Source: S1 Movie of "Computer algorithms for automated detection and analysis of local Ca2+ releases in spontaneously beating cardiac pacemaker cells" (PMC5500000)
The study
The authors isolate single sinoatrial node (pacemaker) cells from rabbit and guinea pig hearts, film their calcium signals in two dimensions with a fast camera, and write software to correct for cell movement and to detect and measure local calcium signals.

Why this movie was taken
It is an example of the raw recordings, with calcium and membrane potential recorded together by perforated patch clamp. Top: greyscale image of fluo-4, a dye that brightens when calcium rises (63x oil lens, about 35 °C). Bottom: a graph that is empty at the start and carries traces by the end; red is fluo-4 signal (F/F0) taken from the whole cell area, blue is membrane potential (mV). The time axis runs 0 to 10000 ms. Imaging was generally at 100 frames/s, so the file probably does not show every frame. No drug is mentioned. Which species this cell is from is not stated, and there is no scale bar.

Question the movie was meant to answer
How does calcium behave over time and across the cell, and how does it relate to membrane potential?

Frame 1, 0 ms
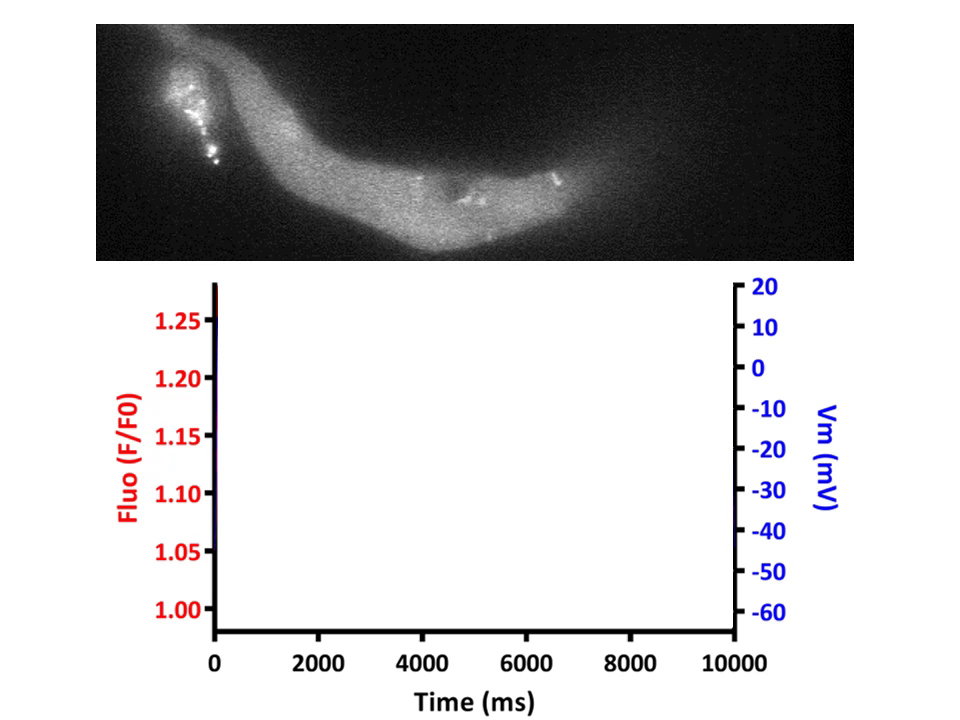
This is a single sinoatrial node cell, the kind that sets the heartbeat, long and tapering with one end blurring out of focus. Two coupled oscillators normally keep such a cell beating. At the surface membrane, ion channels (HCN, L- and T-type calcium, potassium) generate the slow diastolic depolarization and the action potential. Inside, the sarcoplasmic reticulum takes up calcium through SERCA and releases it through ryanodine receptors. In other work, small local releases late in diastole drive the sodium-calcium exchanger, whose inward current helps bring the membrane to threshold. L-type calcium entry then triggers release across the whole cell. Recording fluo-4 and voltage together tests whether local releases precede each beat and how the transient follows it.

The cytoplasm now glows fairly evenly along the in-focus length, with no discrete release site standing out. That fits either a cell-wide transient or quiet diastole; the sliver of trace against the start of the graph seems to reach high values, so the recording may open during a beat, but later frames must settle this. The sharp bright granules are probably dye trapped in organelles, and the dark patch beside them perhaps a vacuole or nucleus. The granular body alongside is probably a damaged cell or fragment.

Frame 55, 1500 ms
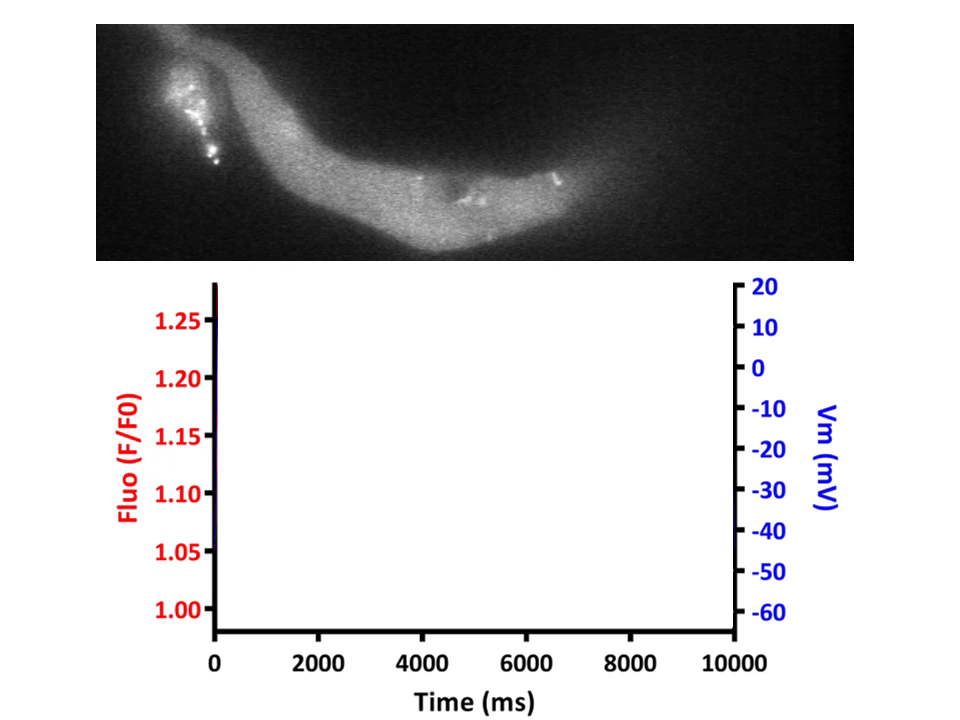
The cell shows no resolvable change in calcium: fluo-4 remains evenly spread through the in-focus cytoplasm, with no local release, travelling wave or contraction. This should not be read as 1.5 s of silence. The graph is the recording's own clock, and its traces have not advanced from the start of the axis, so almost no cell time seems to have passed. The opening image is probably being held, or playback is delayed, and the slightly smoother grain is compression.

The pair therefore cannot show whether the cell is beating, how fast its sarcoplasmic reticulum refills, or whether local releases precede an action potential. It also leaves open whether this even glow is a cell-wide transient or diastole. The bright granules and dark patch are unchanged, but with so little recording time elapsed, that does not yet strengthen the idea that they are fixed structures rather than brief calcium releases.

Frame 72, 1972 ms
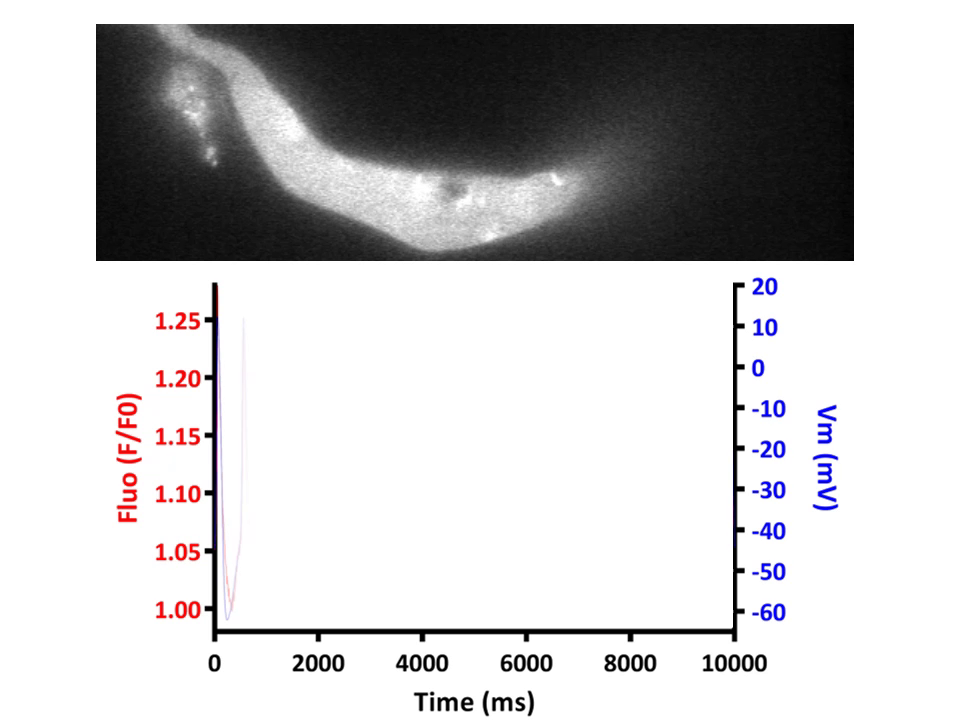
The cell has completed one pacemaker cycle and fired its next action potential. Calcium flashes in the first beat, then falls along the whole in-focus cell as the membrane repolarizes to about −62 mV. Fluo-4 bottoms out slightly after voltage, as expected if SERCA and the sodium-calcium exchanger are still clearing calcium. The membrane then depolarizes slowly to about −40 mV before a steep upstroke near 550 ms on the graph. The beats are roughly 500 ms apart, near 2 per second.

Local releases already appear in this cycle. While calcium is still falling, about 300 ms before the next flash, a patch on the taper side of the dark area flares briefly. Roughly 130 ms before the flash, the upper edge of the bend and the area toward the taper brighten together. Whole-cell fluo-4 creeps up over that period, consistent with releases feeding exchanger current. In rabbit cells such releases also begin on the falling limb of the transient (PMC3695077).

In the flash itself the cell's margins brighten ahead of its thick belly, which fits L-type entry recruiting ryanodine receptors near the surface first. The recording did open during a beat, early in its calcium rise. The sharpest granules and dark patch persist, supporting fixed structures.

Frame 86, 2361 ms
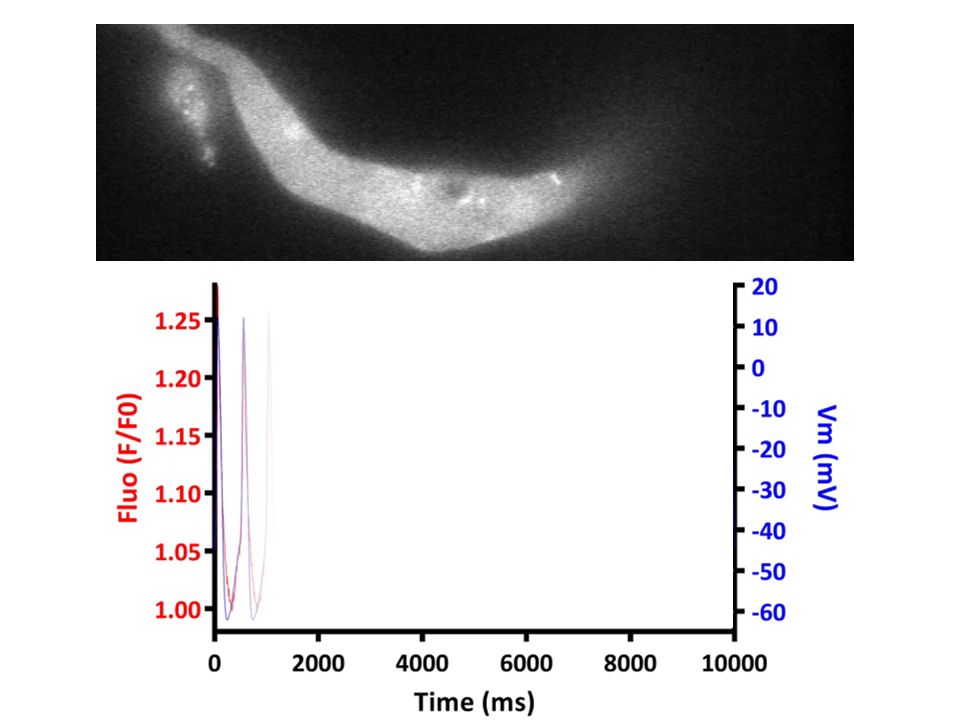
The cell completes a second full cycle and fires again near 1050 ms on the graph, about 480 ms after the last beat, with voltage returning to about −62 mV in between. Calcium clearance, probably by SERCA and the sodium-calcium exchanger, dims the whole cytoplasm over a large part of the cycle. The next rise is much steeper and extends along the whole in-focus length, as expected when L-type entry recruits ryanodine receptors throughout the cell. The margins again lead the thick belly.

Two local rises precede it. A small spot left of the dark patch brightens near the calcium minimum, about 160 ms before the flash, and fades. Then the upper edge of the bend brightens while most of the cytoplasm is still dim, within about 70 ms of the flash. Both are probably ryanodine receptor clusters opening before threshold, although the second could be the uneven start of the triggered transient.

A bright granule at the bend and small bright points beside the dark area and on the lower edge persist through diastole. These are at least partly fixed structures, and the releases occur beside or around them.

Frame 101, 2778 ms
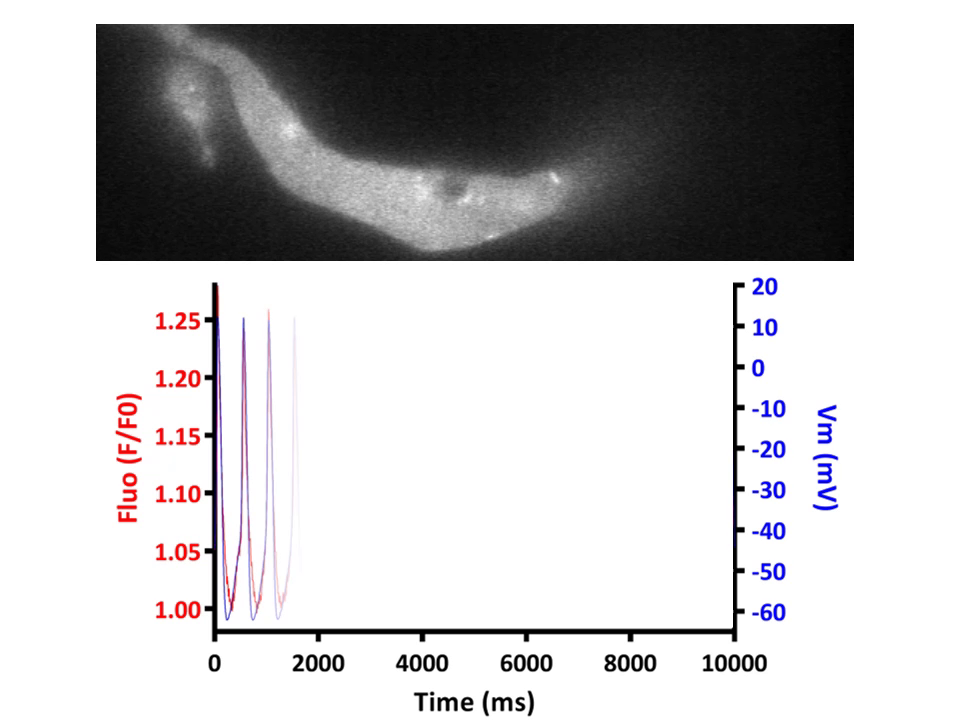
The cell completes a third cycle at almost the same rate, firing near 1550 ms on the graph. The action potential again peaks near +12 mV and the membrane again returns to about −62 mV between beats, so the pacemaker rhythm is steady. Calcium peaks look less uniform: fluo-4 slightly overtops the voltage trace at the 1050 ms beat but not at the 550 ms one. That may reflect beat-to-beat differences in sarcoplasmic reticulum load or release, or just noise in a small signal.

Local release returns at several places in this diastole. Near the calcium minimum an area on the taper side of the dark patch brightens. The upper edge of the bend and the area left of the dark patch follow while most cytoplasm is dim, roughly 130 ms before the steep rise. A brief patch low in the arm had also brightened while the previous transient was falling. The separation of these sites suggests independent ryanodine receptor clusters opening as the store refills. The granule at the bend never disappears, so dye or cell thickness contributes there, but the brightening beside it comes and goes.

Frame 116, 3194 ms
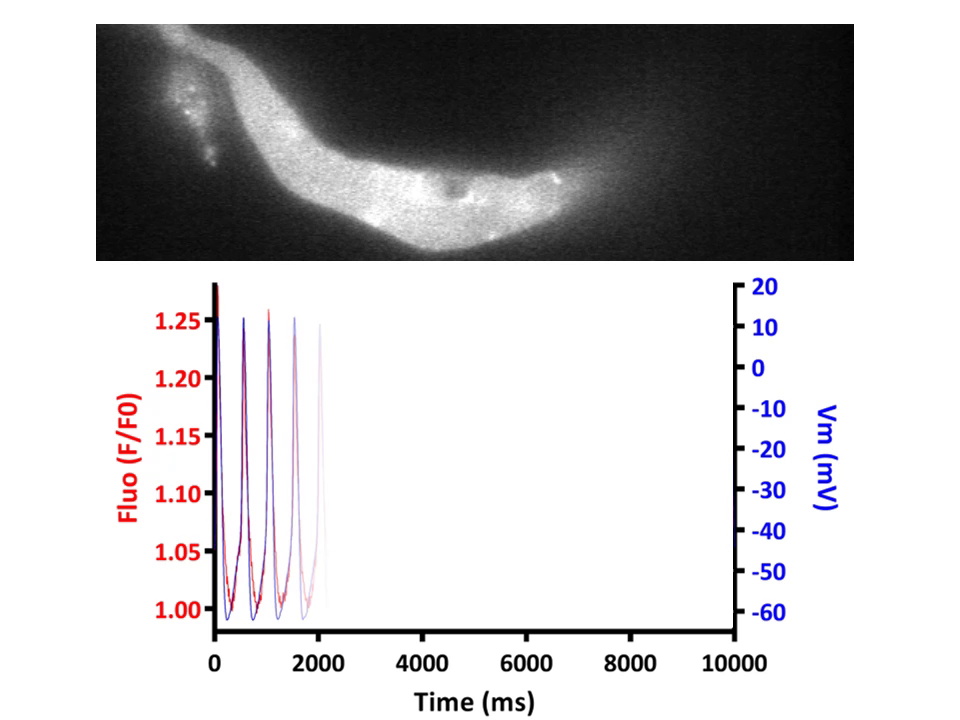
The cell repolarizes to about −62 mV and fires again near 2050 ms on the graph, keeping its interval of about 500 ms. Fluo-4 jumps along the whole in-focus length, margins ahead of the belly, as expected when L-type entry at the surface synchronizes ryanodine receptors.

The clearest local event comes much earlier. While the previous transient is still falling, about 160 ms after its peak, a broad patch lights up in the belly just below the dark patch and fades over about 100 ms. That is probably a ryanodine receptor cluster that the beat left unfired or that recovered early. A second, smaller rise follows left of the dark patch, about 160 ms before the current flash.

The bend does not clearly brighten before this upstroke, so its constant bright point is mostly dye or thickness, and release there does not occur every cycle. The slow whole-cell rise before threshold still recurs on the traces.

Fluo-4 at the 1550 ms beat again peaks below the voltage trace, after the higher 1050 ms peak; weak alternans is possible, but too few beats are visible. The neighbouring fragment shows no flash of its own, supporting its reading as inert or damaged.

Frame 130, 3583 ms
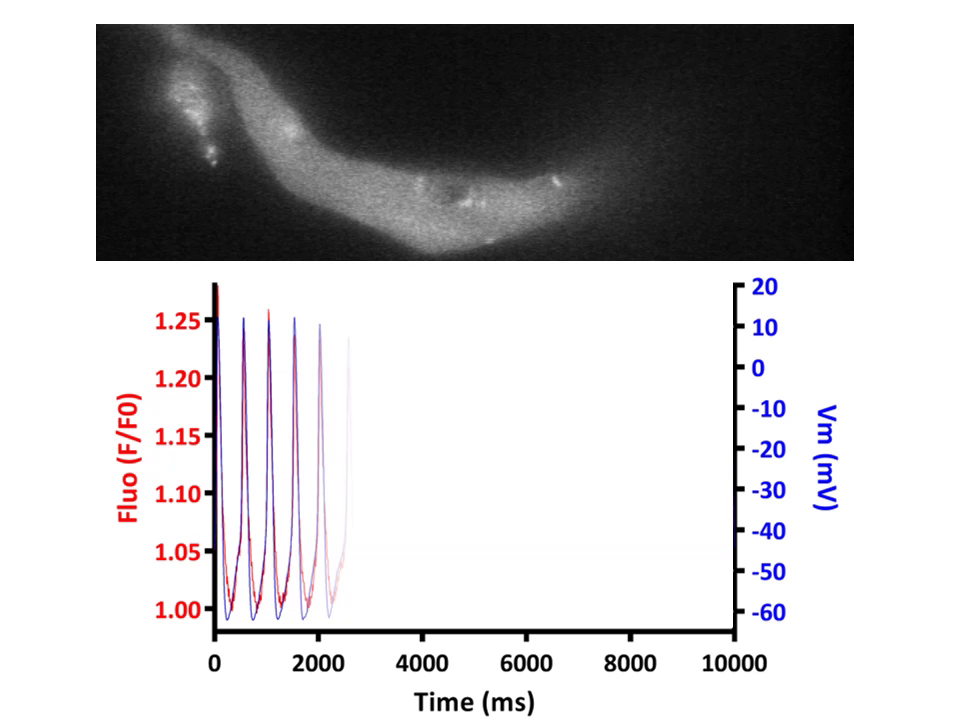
The cell passes through one diastole and makes two local calcium releases at different phases. Just after the flash, while the whole cell is still bright, a broad patch in the arm below the bend stays up as its surroundings fall. That is probably release that lags the beat. Cytoplasmic calcium then falls quickly, then more slowly to its minimum, consistent with clearance by SERCA and the exchanger.

Near that minimum a small area left of the dark patch brightens, with diffuse signal spreading along the nearby upper edge, while most cytoplasm stays dim. It fades again by the current frame as calcium creeps up along the whole cell. Such a brief, off-centre rise is what a ryanodine receptor cluster opening in a refilled store would produce, and the same area brightened in each of the last three diastoles.

The granule at the bend stays visible throughout diastole, favouring a mostly fixed bright structure.

The traces show the next upstroke near 2580 ms, an interval of about 560 ms, longer than before. The image still looks diastolic, so graph and image may be offset, and I cannot say how far this release preceded the upstroke.

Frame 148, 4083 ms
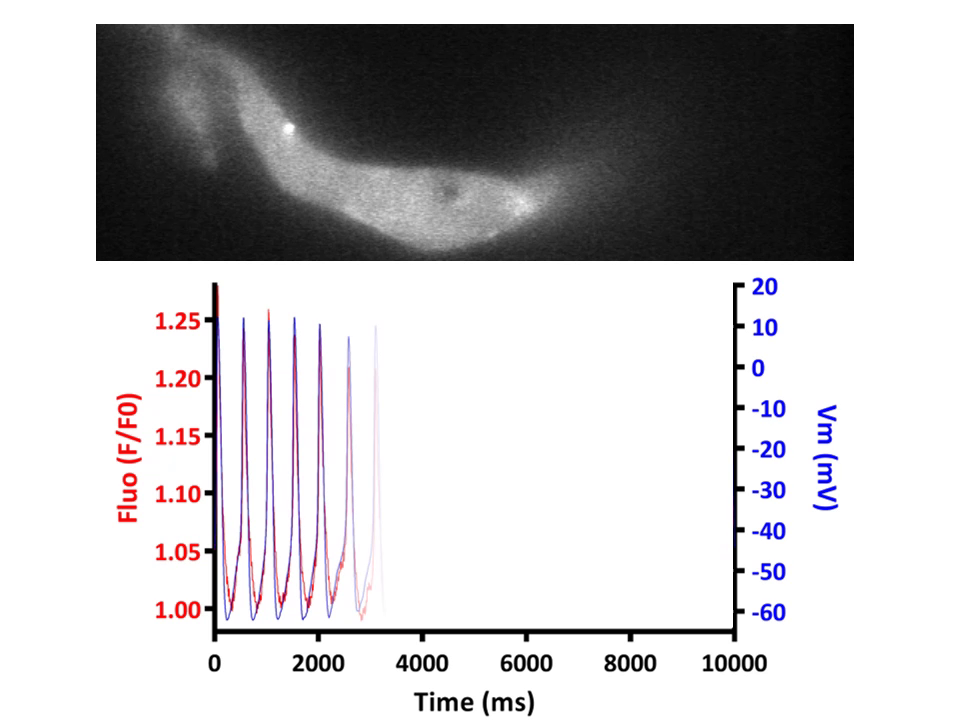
The cell completes the delayed beat near 2580 ms on the graph, clears its calcium and fires again near 3100 ms, an interval of about 520 ms. Just before the delayed flash the upper edge of the bend brightens strongly, and the area left of the dark patch with it. This is either a late release or the uneven onset of the triggered transient. Both the action potential (about +8 mV) and the fluo-4 peak (about 1.21) were smaller at the late beat, so less L-type entry or store release is possible. The graph's faint leading edge simply runs a few hundred milliseconds ahead of the image, which explains the diastolic picture I noted last time.

The cell then shifts slightly and its focal plane, or height, changes. The neighbouring fragment blurs, granules by the dark patch vanish, and the bend patch sharpens to a point. That point is thus probably a dye-rich granule. Small spots toward the tapering, out-of-focus end sharpen at the same moment and stay brighter than their surroundings as the next transient builds. They are probably structures brought into focus rather than a local release.

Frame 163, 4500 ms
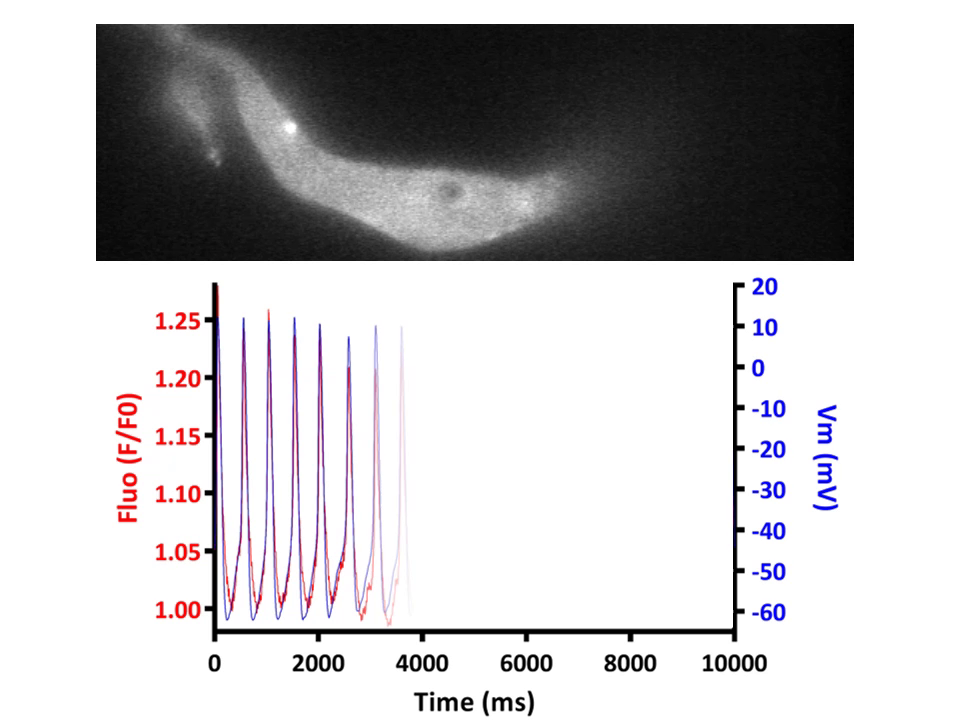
The cell completes another cycle and fires near 3600 ms on the graph, back to an interval of about 500 ms. Calcium is cleared along the whole in-focus length, and while most cytoplasm is still dim a short streak brightens along the upper edge beside the bend granule. It fades before the steep cell-wide transient, so it was probably a late-diastolic opening of a ryanodine receptor cluster, about 160 ms before the transient's rise. It is bright for only about 30 ms. The granule persists separately, so a real release site lies next to it. The belly beside and below the dark patch brightens next, just before the whole cell does.

The spots toward the taper stay brighter than their surroundings even at the calcium minimum, which supports fixed structures brought into focus. They do not lead this beat.

Action potentials have recovered to about +10 mV, but the 3100 ms fluo-4 peak stayed near 1.21 and the minimum fell below 1.00. My reading of reduced entry or store release therefore weakens, because the focal shift or bleaching could explain much of that drop.

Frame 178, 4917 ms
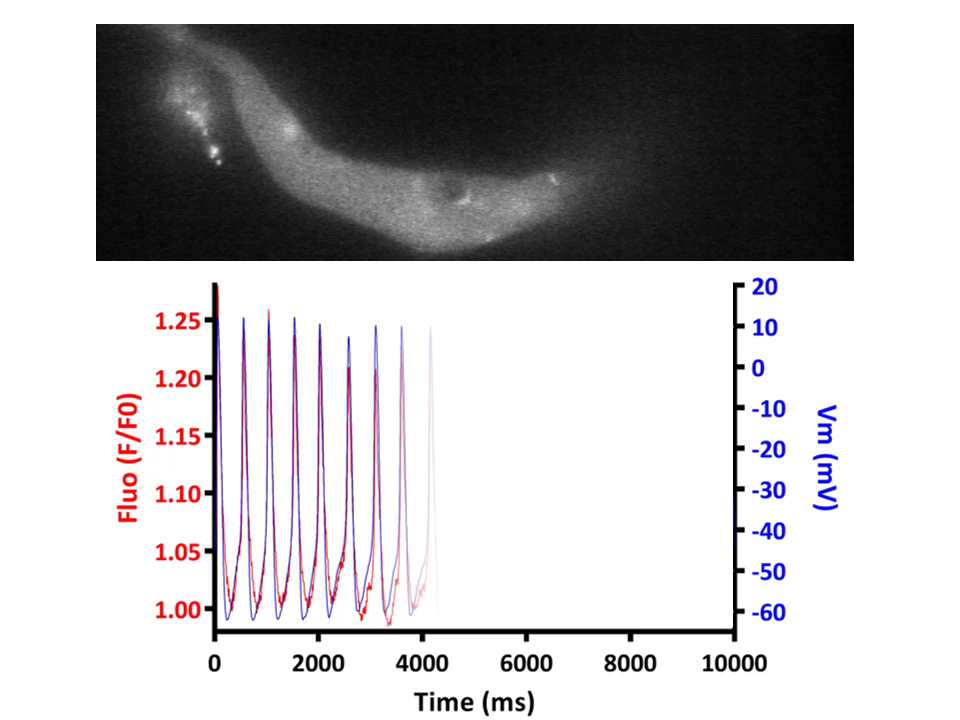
The cell clears the calcium from its last beat, with fluo-4 falling quickly along the whole in-focus length and then levelling off in diastole. At that minimum, about 260 ms after the flash, a strong streak lights up along the upper edge of the bend and fades within about 30 ms. The taper side of the dark patch and then a small area just left of it brighten over the next 100 ms while most cytoplasm stays dim, and they have faded somewhat by the current frame. The bend streaked in the last cycle too, and the area left of the dark patch brightened before the delayed 2580 ms beat, so both are probably recurrent sites where ryanodine receptors open once the store has refilled.

The next upstroke comes near 4150 ms on the graph, an interval of about 560 ms, as long as the delayed beat's. Strong local release early in this diastole was therefore not enough to make the beat early.

The earlier focal plane returns: the granules beside the dark patch reappear in place, confirming fixed structures, and the bend granule blurs. The fluo-4 minimum is back near 1.00 and the 3600 ms peak exceeds the previous one. Bleaching would not reverse, so the earlier drop was probably mostly focal, though changing store release remains possible.

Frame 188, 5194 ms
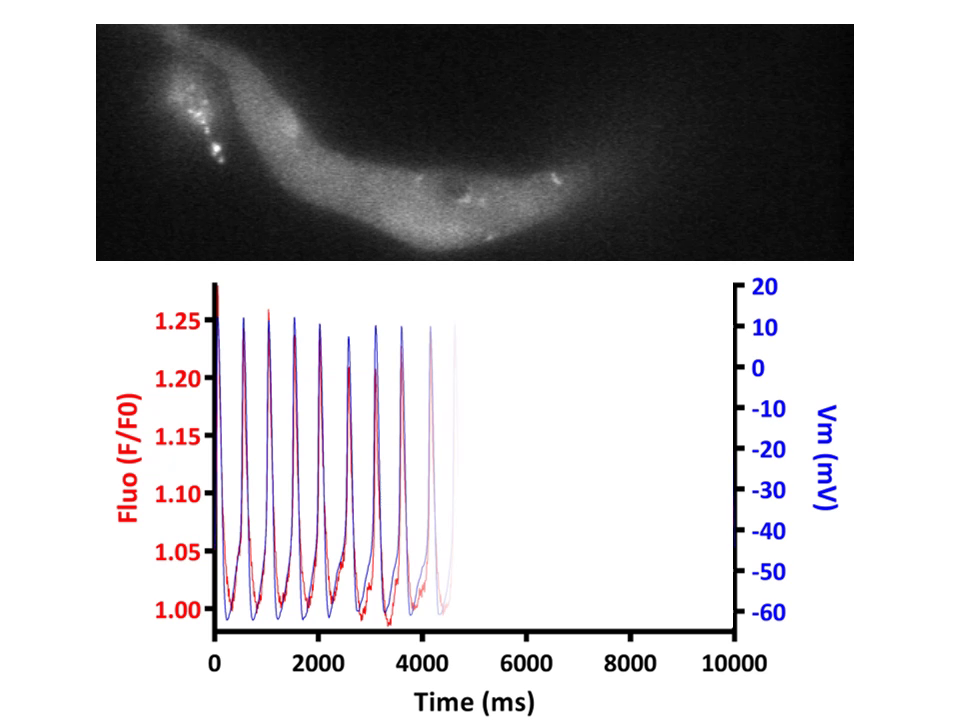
The cell fires the beat that was pending last time. The upper edge of the bend flares just before it, then calcium jumps along the whole in-focus length, as expected when L-type entry synchronizes ryanodine receptors. Clearance is fast at first, then levels off as diastole begins. The lower belly, below the dark patch, rises later than the margins and stays somewhat brighter as the rest dims. The belly is the cell's broadest part, so calcium may simply take longer to reach and leave its interior. A faint patch there late in the fall suggests some late release as well.

On the graph, which still leads the image, the next upstroke comes near 4620 ms and reaches about +10 mV. That interval of roughly 460 ms is shorter than the preceding 560 ms, so the slowing was not progressive.

A small point left of the dark patch persists into early diastole, so a fixed granule lies within or beside the recurrent release site I proposed there.

